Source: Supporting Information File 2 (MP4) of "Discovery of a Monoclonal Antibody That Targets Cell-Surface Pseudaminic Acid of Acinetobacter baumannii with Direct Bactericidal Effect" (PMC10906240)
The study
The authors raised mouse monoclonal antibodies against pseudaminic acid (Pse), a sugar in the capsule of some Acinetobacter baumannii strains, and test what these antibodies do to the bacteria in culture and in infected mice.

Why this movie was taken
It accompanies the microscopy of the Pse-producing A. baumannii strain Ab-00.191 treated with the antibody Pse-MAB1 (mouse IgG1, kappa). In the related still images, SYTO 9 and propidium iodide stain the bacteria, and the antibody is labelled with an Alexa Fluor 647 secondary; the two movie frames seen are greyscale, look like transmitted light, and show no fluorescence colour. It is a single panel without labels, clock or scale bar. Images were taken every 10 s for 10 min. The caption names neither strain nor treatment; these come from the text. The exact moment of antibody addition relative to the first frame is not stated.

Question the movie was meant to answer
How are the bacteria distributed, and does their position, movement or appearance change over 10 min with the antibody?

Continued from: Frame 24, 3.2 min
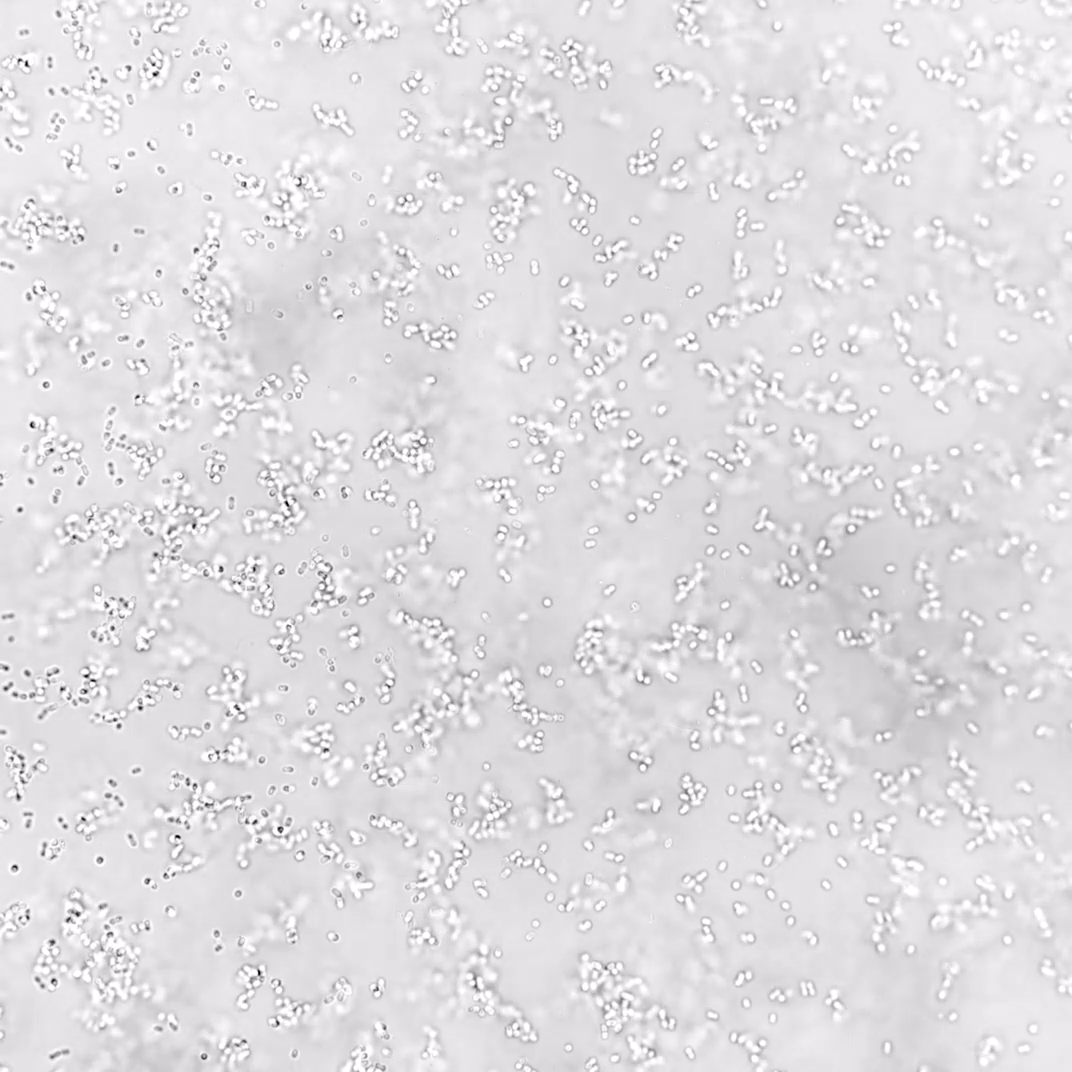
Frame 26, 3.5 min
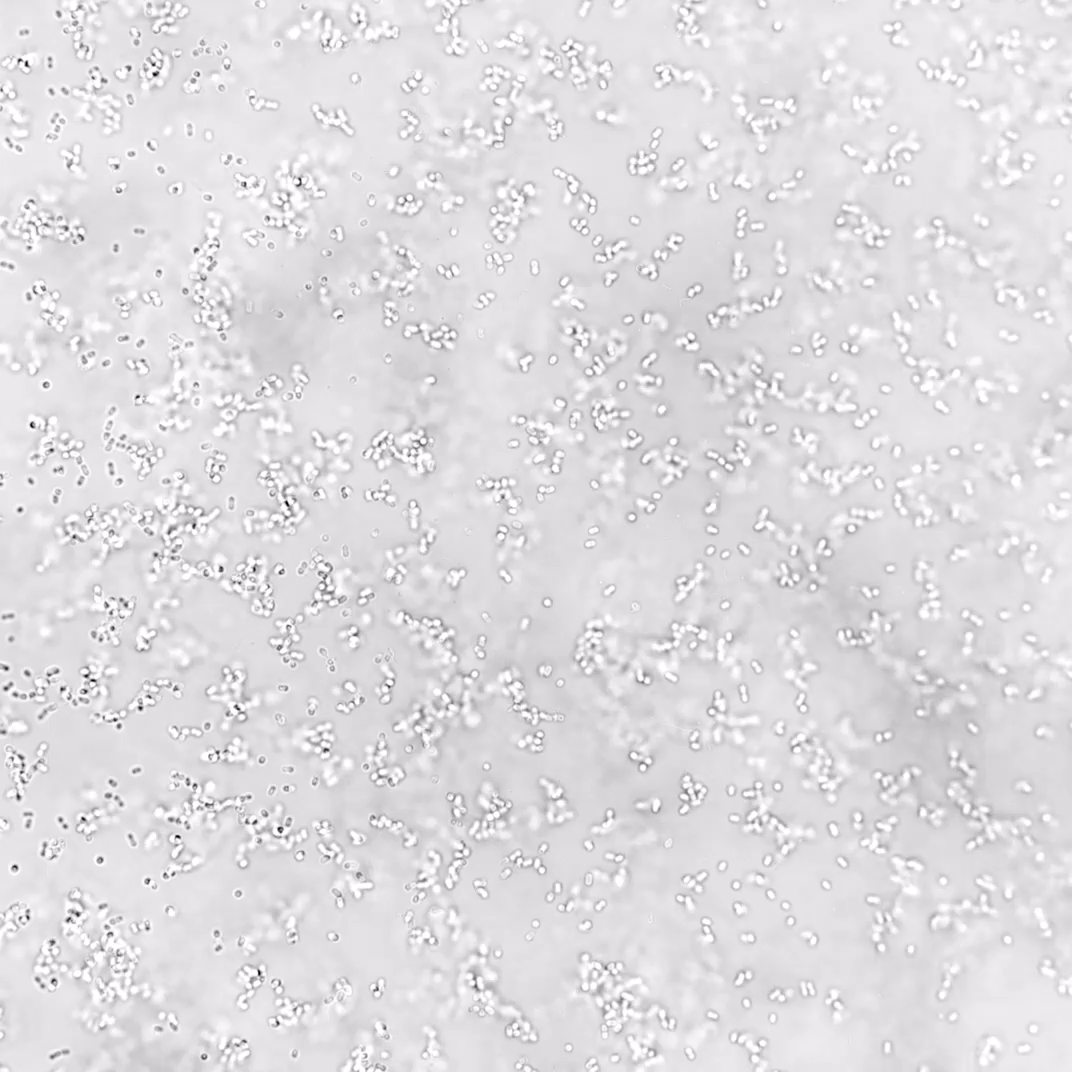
Aggregates are still being carried through the liquid above a fixed surface layer, and a second suspended mass now follows much the same route as the first. The first broad shadow continues down and to the right, reaching the lower right clusters. The second enters the upper middle of the field and by 3.5 min lies over the right-central clusters. Two masses moving the same way support slow bulk flow over independent diffusion, while the shadow beside the left clusters again stays nearly still, as if held or in slower fluid. The chains, pairs and lone cells beneath keep their arrangement.

Capture remains sparse. Just right of the central clusters, a small group comes into focus next to an attached cell at 3.3 min and is still there at 3.5 min while its neighbours stay equally sharp, so it probably landed. It could be held by the glass, by capsule contacts or by antibody bridges. I see no clear detachment or lysis.

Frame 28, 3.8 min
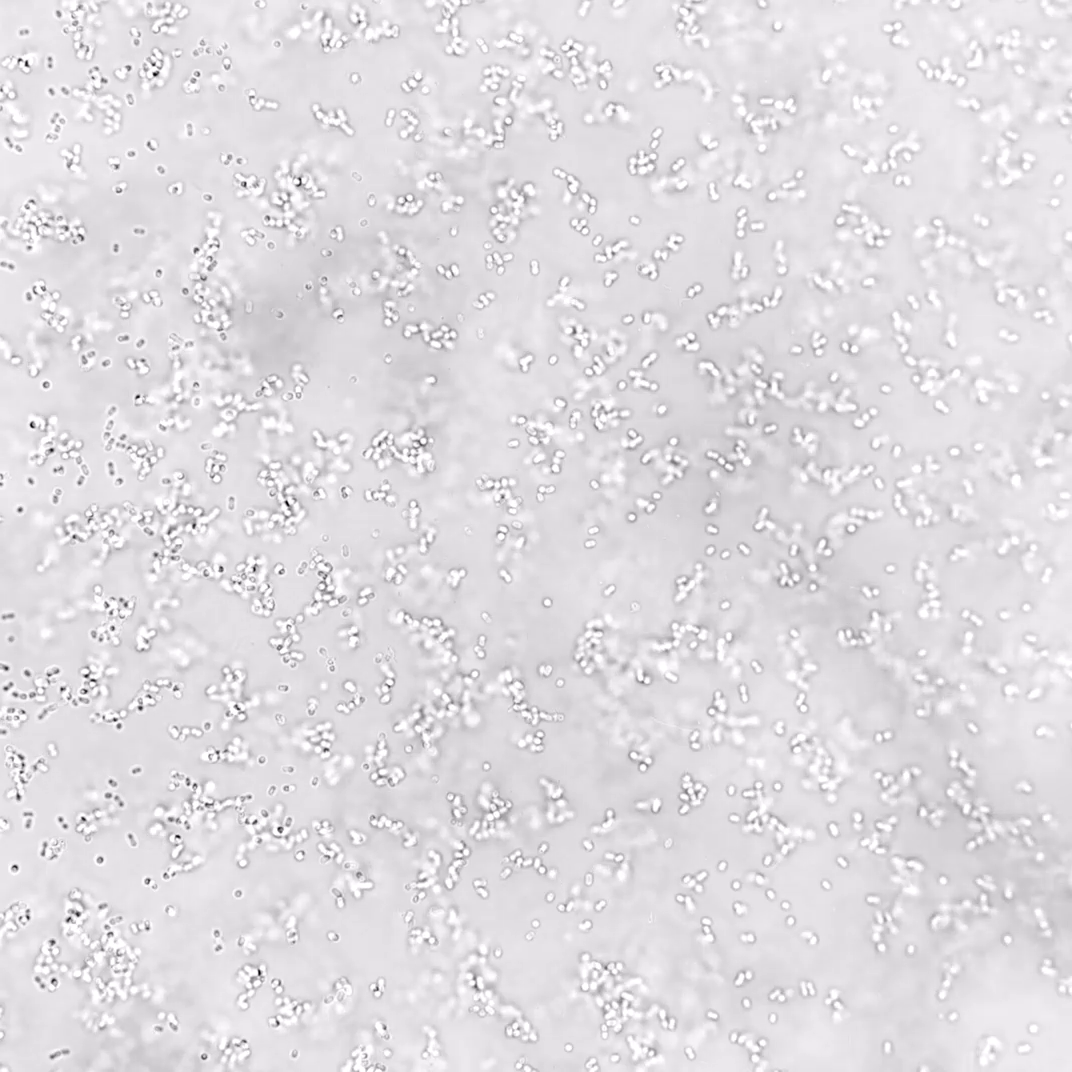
The liquid keeps carrying suspended aggregates over a surface layer that barely changes. The first broad shadow reaches the right-hand edge of the field, below the lower right clusters. The second follows it down from the right-central clusters, and the two cover similar distances in 20 s. A shared direction and similar speed are what slow flow or convection would produce, whereas independently diffusing masses would spread apart at random. The shadow beside the left clusters still holds its place, so it is probably anchored or in slower fluid.

A few bacteria seem to be joining the layer: blurred material in the upper middle and at the left edge resolves into small groups of cells while most neighbours keep their focus. This fits continued settling of ready-made clumps, though slight tilting of loosely held cells could look the same. Chains, pairs and lone cells beneath the passing masses stay fixed, with no clear lysis. Whether antibody bridges or natural adhesion hold the clumps together remains open.

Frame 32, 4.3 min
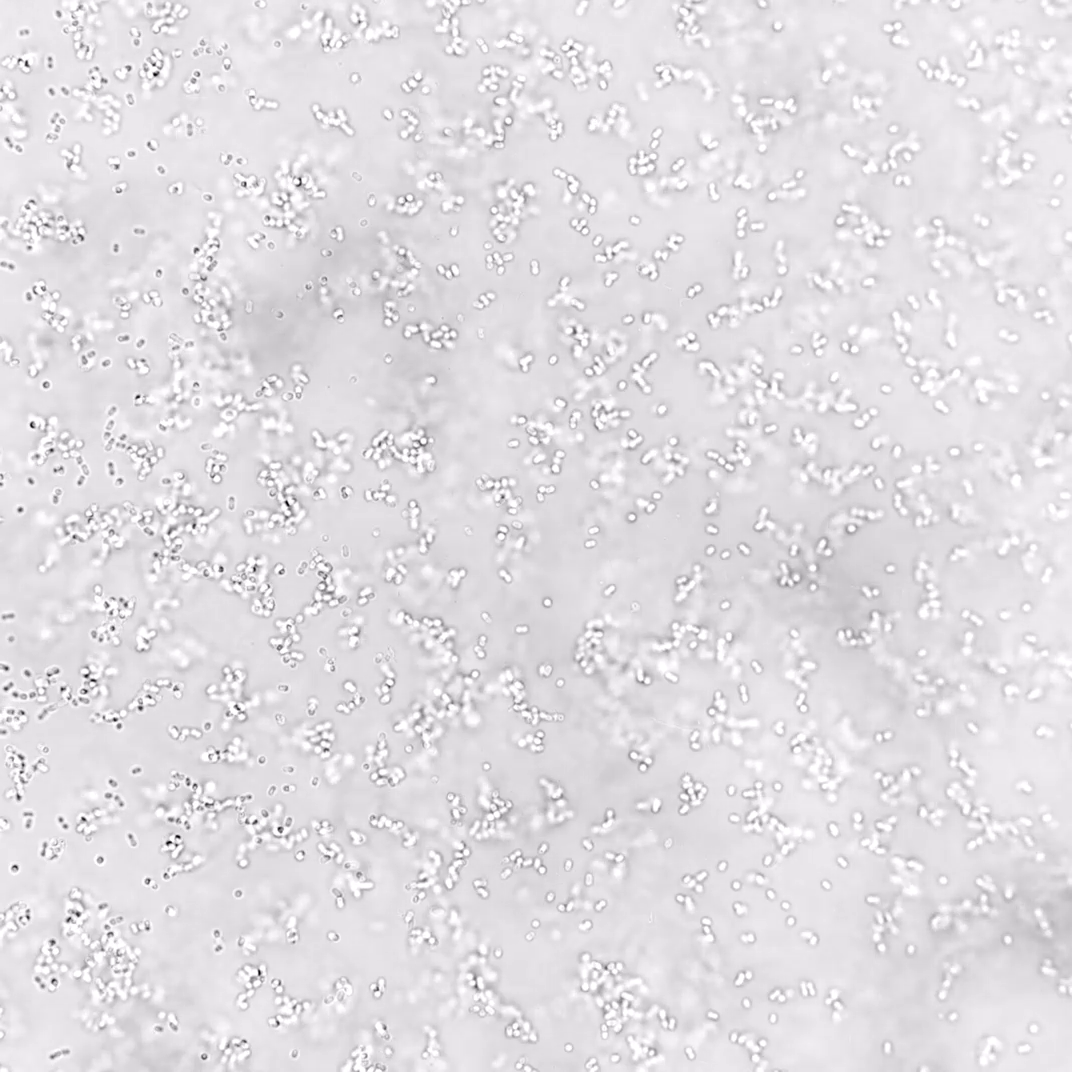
The suspended aggregates are still drifting over a fixed layer. The second broad shadow moves down and right from the right-central clusters by some 15 cell widths in 30 s, close to its earlier pace. The first has reached the lower right edge, and the part still in view there hardly moves. Their speeds seem to part, but most of the leading mass may simply have left the field, so slower fluid near the glass or snagging on attached clusters are only possibilities. The shadow beside the left clusters again stays put.

Beneath them, chains, pairs and isolated cells keep their arrangement. In the upper middle, a blurred group resolves into several cells while its neighbours stay equally sharp, so it probably settled or tilted onto the surface still joined. Just right of the central clusters, the group that landed earlier keeps pivoting until about 4.2 min, then stops in line with the attached pair beside it. A clump can thus hang by one contact and later lock as more contacts form, probably with glass and neighbours together. That again shows cohesion between cells, but not whether Pse-MAB1 bridges or natural adhesion provide it. No lysis or break-up is evident.

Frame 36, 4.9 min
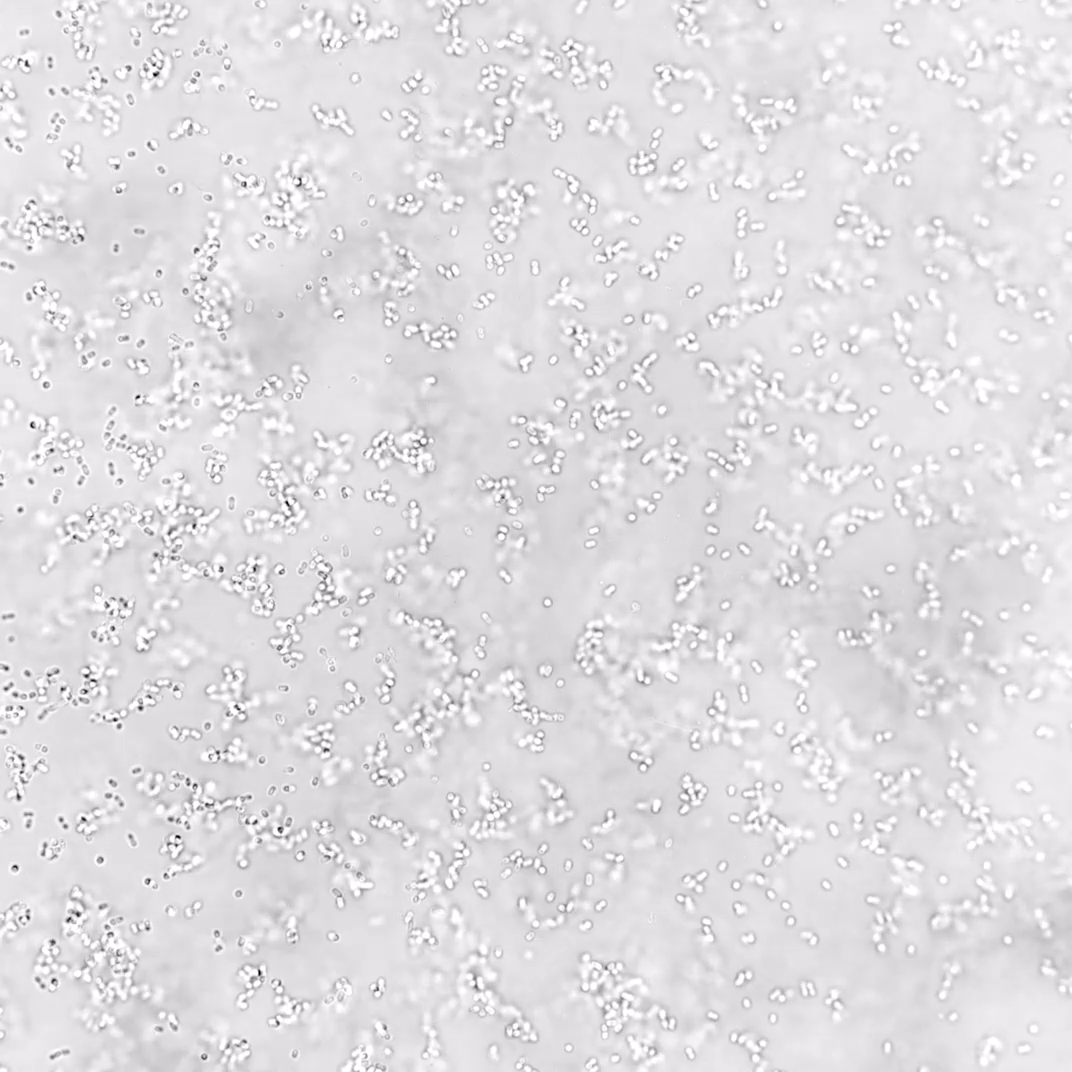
The attached layer is still gaining small, ready-made groups while the cells already on it hold their places. In the lower middle, blurred material sharpens into a curved chain from about 4.6 min, and near the upper left a hazy group resolves into several touching cells. Neighbours stay equally sharp, so these groups probably sank or tilted onto the surface still joined. Such loose, open chains fit cells fixed where they first stick, but Pse-MAB1 bridging and natural clumping would look alike here.

Overhead, the second broad shadow drifts right and slightly down by very roughly ten cell widths, slowing and growing fainter, while the first mostly leaves at the edge. Fainter masses follow from the left: one crosses the left clusters toward the middle of the field, and another enters at the left edge and slides over the lower left clusters by 4.9 min. The shadow beside the left clusters darkens as the first of these passes and pales once it has gone, while its outline stays in place. Overlap with passing material explains that better than loss of cells, so the mass there still looks held. The attached cells show no clear lysis.

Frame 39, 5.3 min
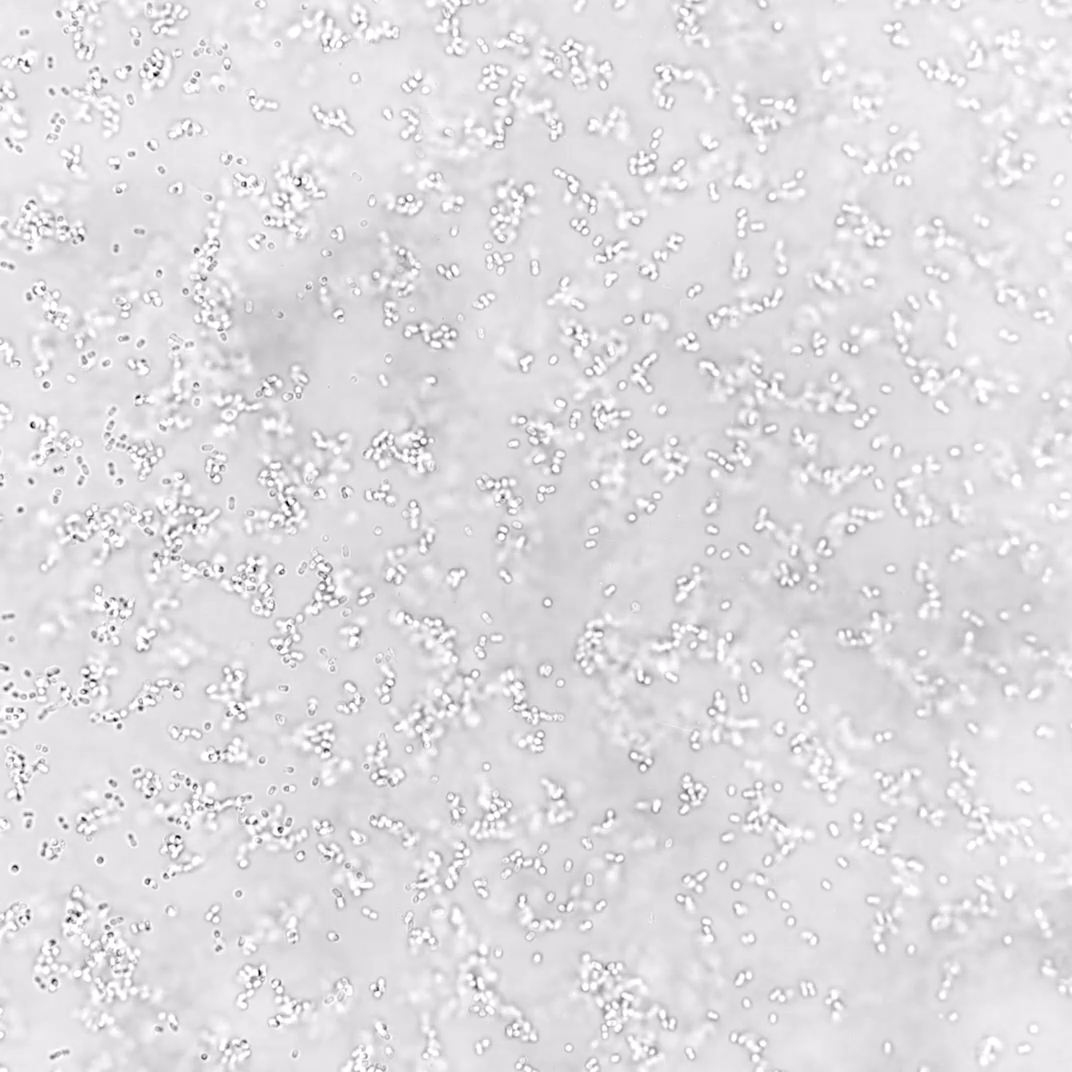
Small clumps are still landing while the cells already attached hold their places for another 20 s. Near the lower left, a rounded clump of about eight cells, which had been sinking and turning, comes fully into focus at 5.0 min and stays. The curved chain in the lower middle also resolves along its whole length, so its far end has probably tilted down onto the surface. Both arrive still joined, which shows cohesion among the cells but not whether Pse-MAB1, natural clumping or both supply it.

Chains, pairs and lone cells on the right keep their spacing and outlines as the second broad shadow drifts a little farther right and spreads thinner. This aggregate is probably loosening, rotating or leaving the focal depth. Spreading alone cannot distinguish these, so it is not evidence that cell contacts are failing. The shadow beside the left clusters darkens again and extends toward the neighbouring group, which fits fresh material drifting over it. A faint new shadow also gathers over the lower middle clusters, so the liquid still holds unsettled bacteria. No lysis is visible.

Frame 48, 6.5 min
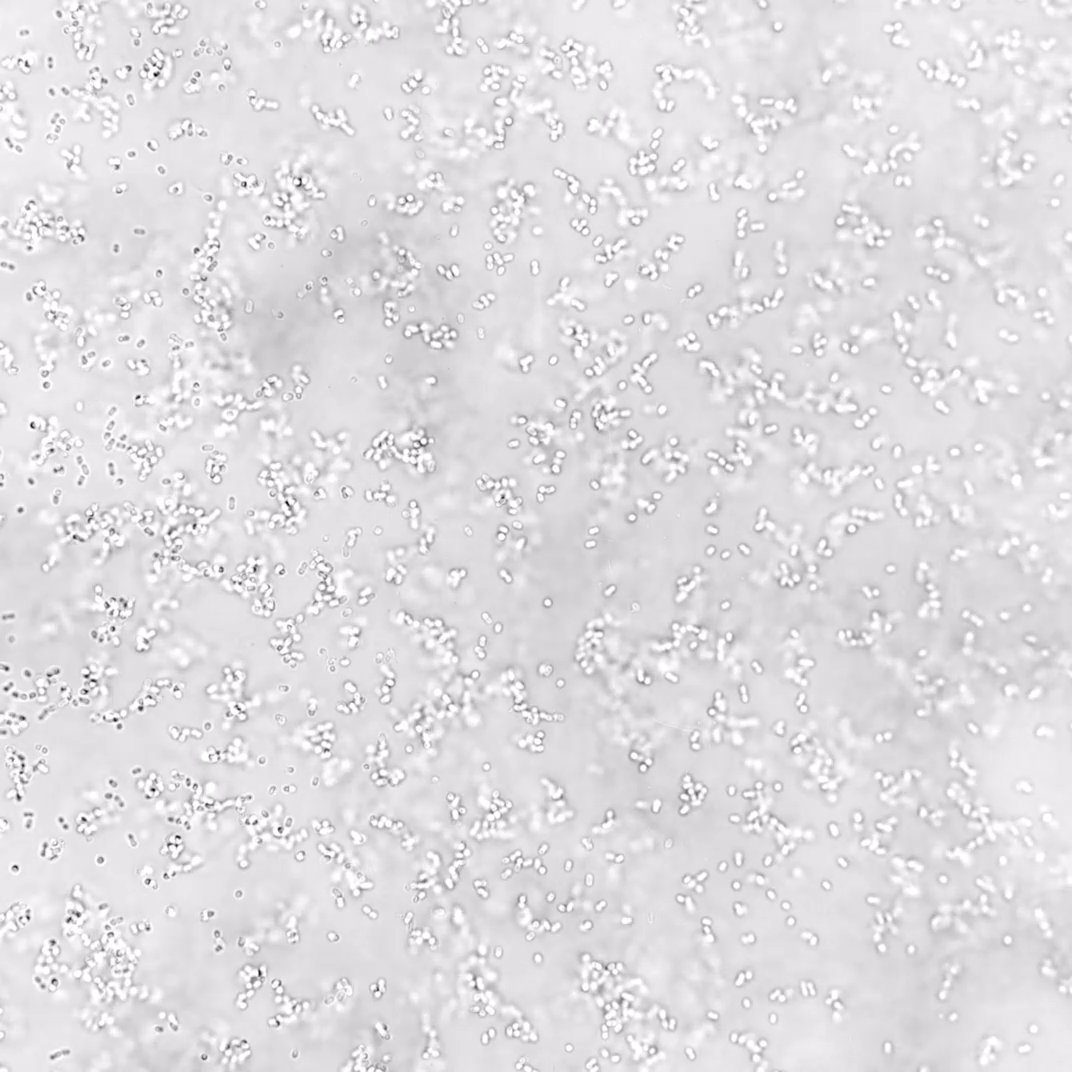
Most attached bacteria remain locked in place for another 70 s while the liquid carries the second suspended aggregate out over the right-hand edge. Its broad shadow darkens again as it drifts right from about 5.6 to 5.8 min, then pales. This recovery weakens my suggestion that the aggregate was loosening: turning, or moving nearer to and then farther from focus, fits better. The shadow beside the left clusters persists with much the same outline, suggesting a mass held by taller clusters, or resting in slow fluid.

Cells and clumps still join the layer. Between the left and central clusters, a free cell roams around an attached group until about 5.8 min, then stops beside it at 6.0 min and stays. Near the lower right, blurred material sinks against the free end of an attached chain from about 6.1 min, and more cells of the chain come into focus. At the left edge, a clump that arrived about two minutes ago turns and slides a little before settling, so its hold on the glass is looser than that of the older clusters, although its cells stay joined. No clear lysis is visible, and whether Pse-MAB1 provides the cell-to-cell bonds remains untested here.

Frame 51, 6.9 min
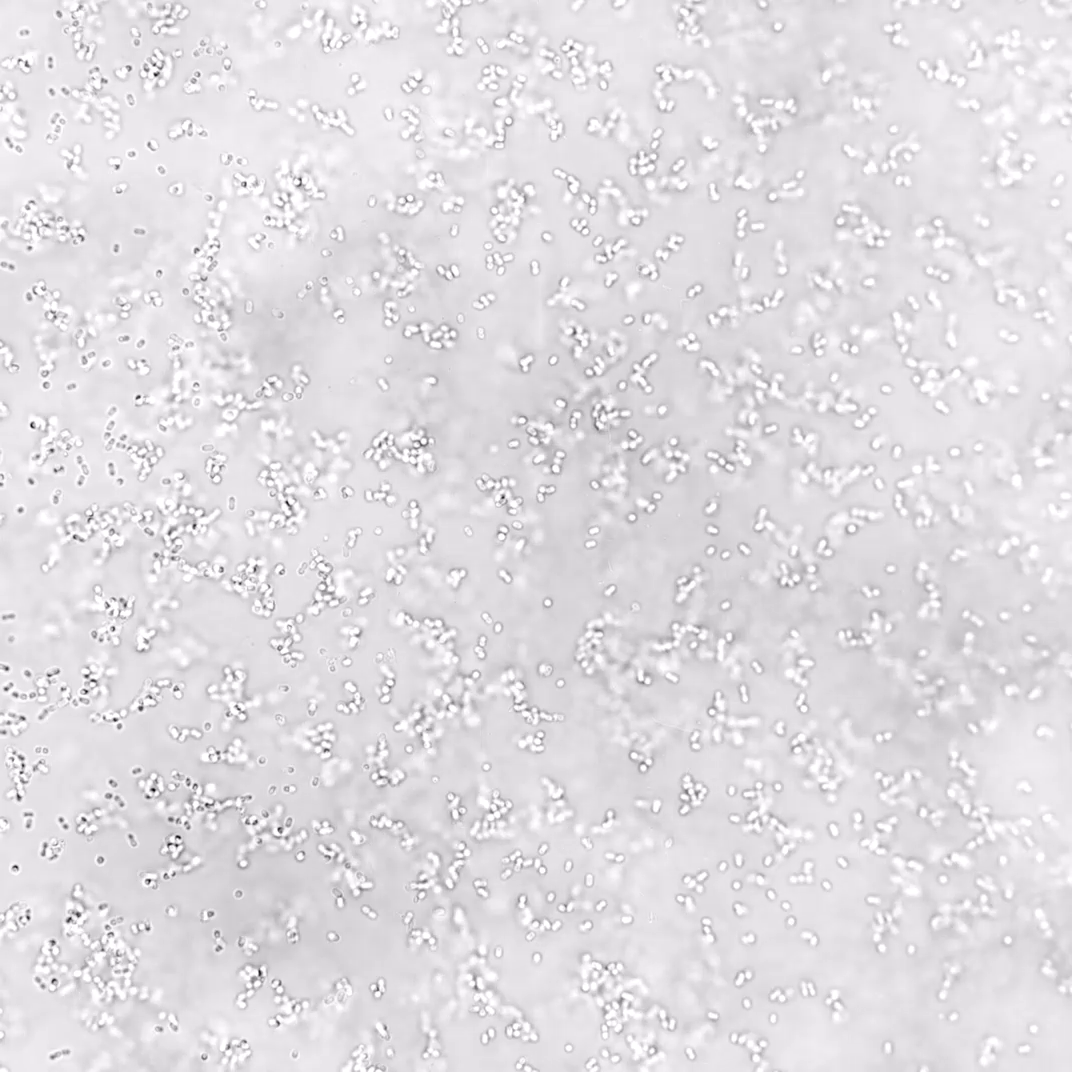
The attached bacteria stay locked in place while slow flow brings two more suspended masses over them. A dark patch appears over the shadow beside the left clusters at 6.7 min, slides right and down toward the central clusters, and thins by 6.9 min. The inner, arched mass beside the left clusters keeps its place and outline throughout, though it looks paler once the patch has gone. The moving patch was therefore probably a separate body passing over a held one, not a piece torn from it, so it says nothing about cell-to-cell bonds breaking.

A second new shadow enters from the left edge at about 6.7 min and crosses the lower left clusters in the same direction. Each moves by ten or more cell widths in 10 s, about 1 µm/s or slightly faster if a cell is about 1 µm wide, and their shared course again favours slow flow over diffusion. The chains, pairs and lone cells beneath do not shift, and I see no clear detachment or lysis. Suspended aggregates thus remain, but their passage tests anchorage only weakly and says nothing new about Pse-MAB1 bridging.

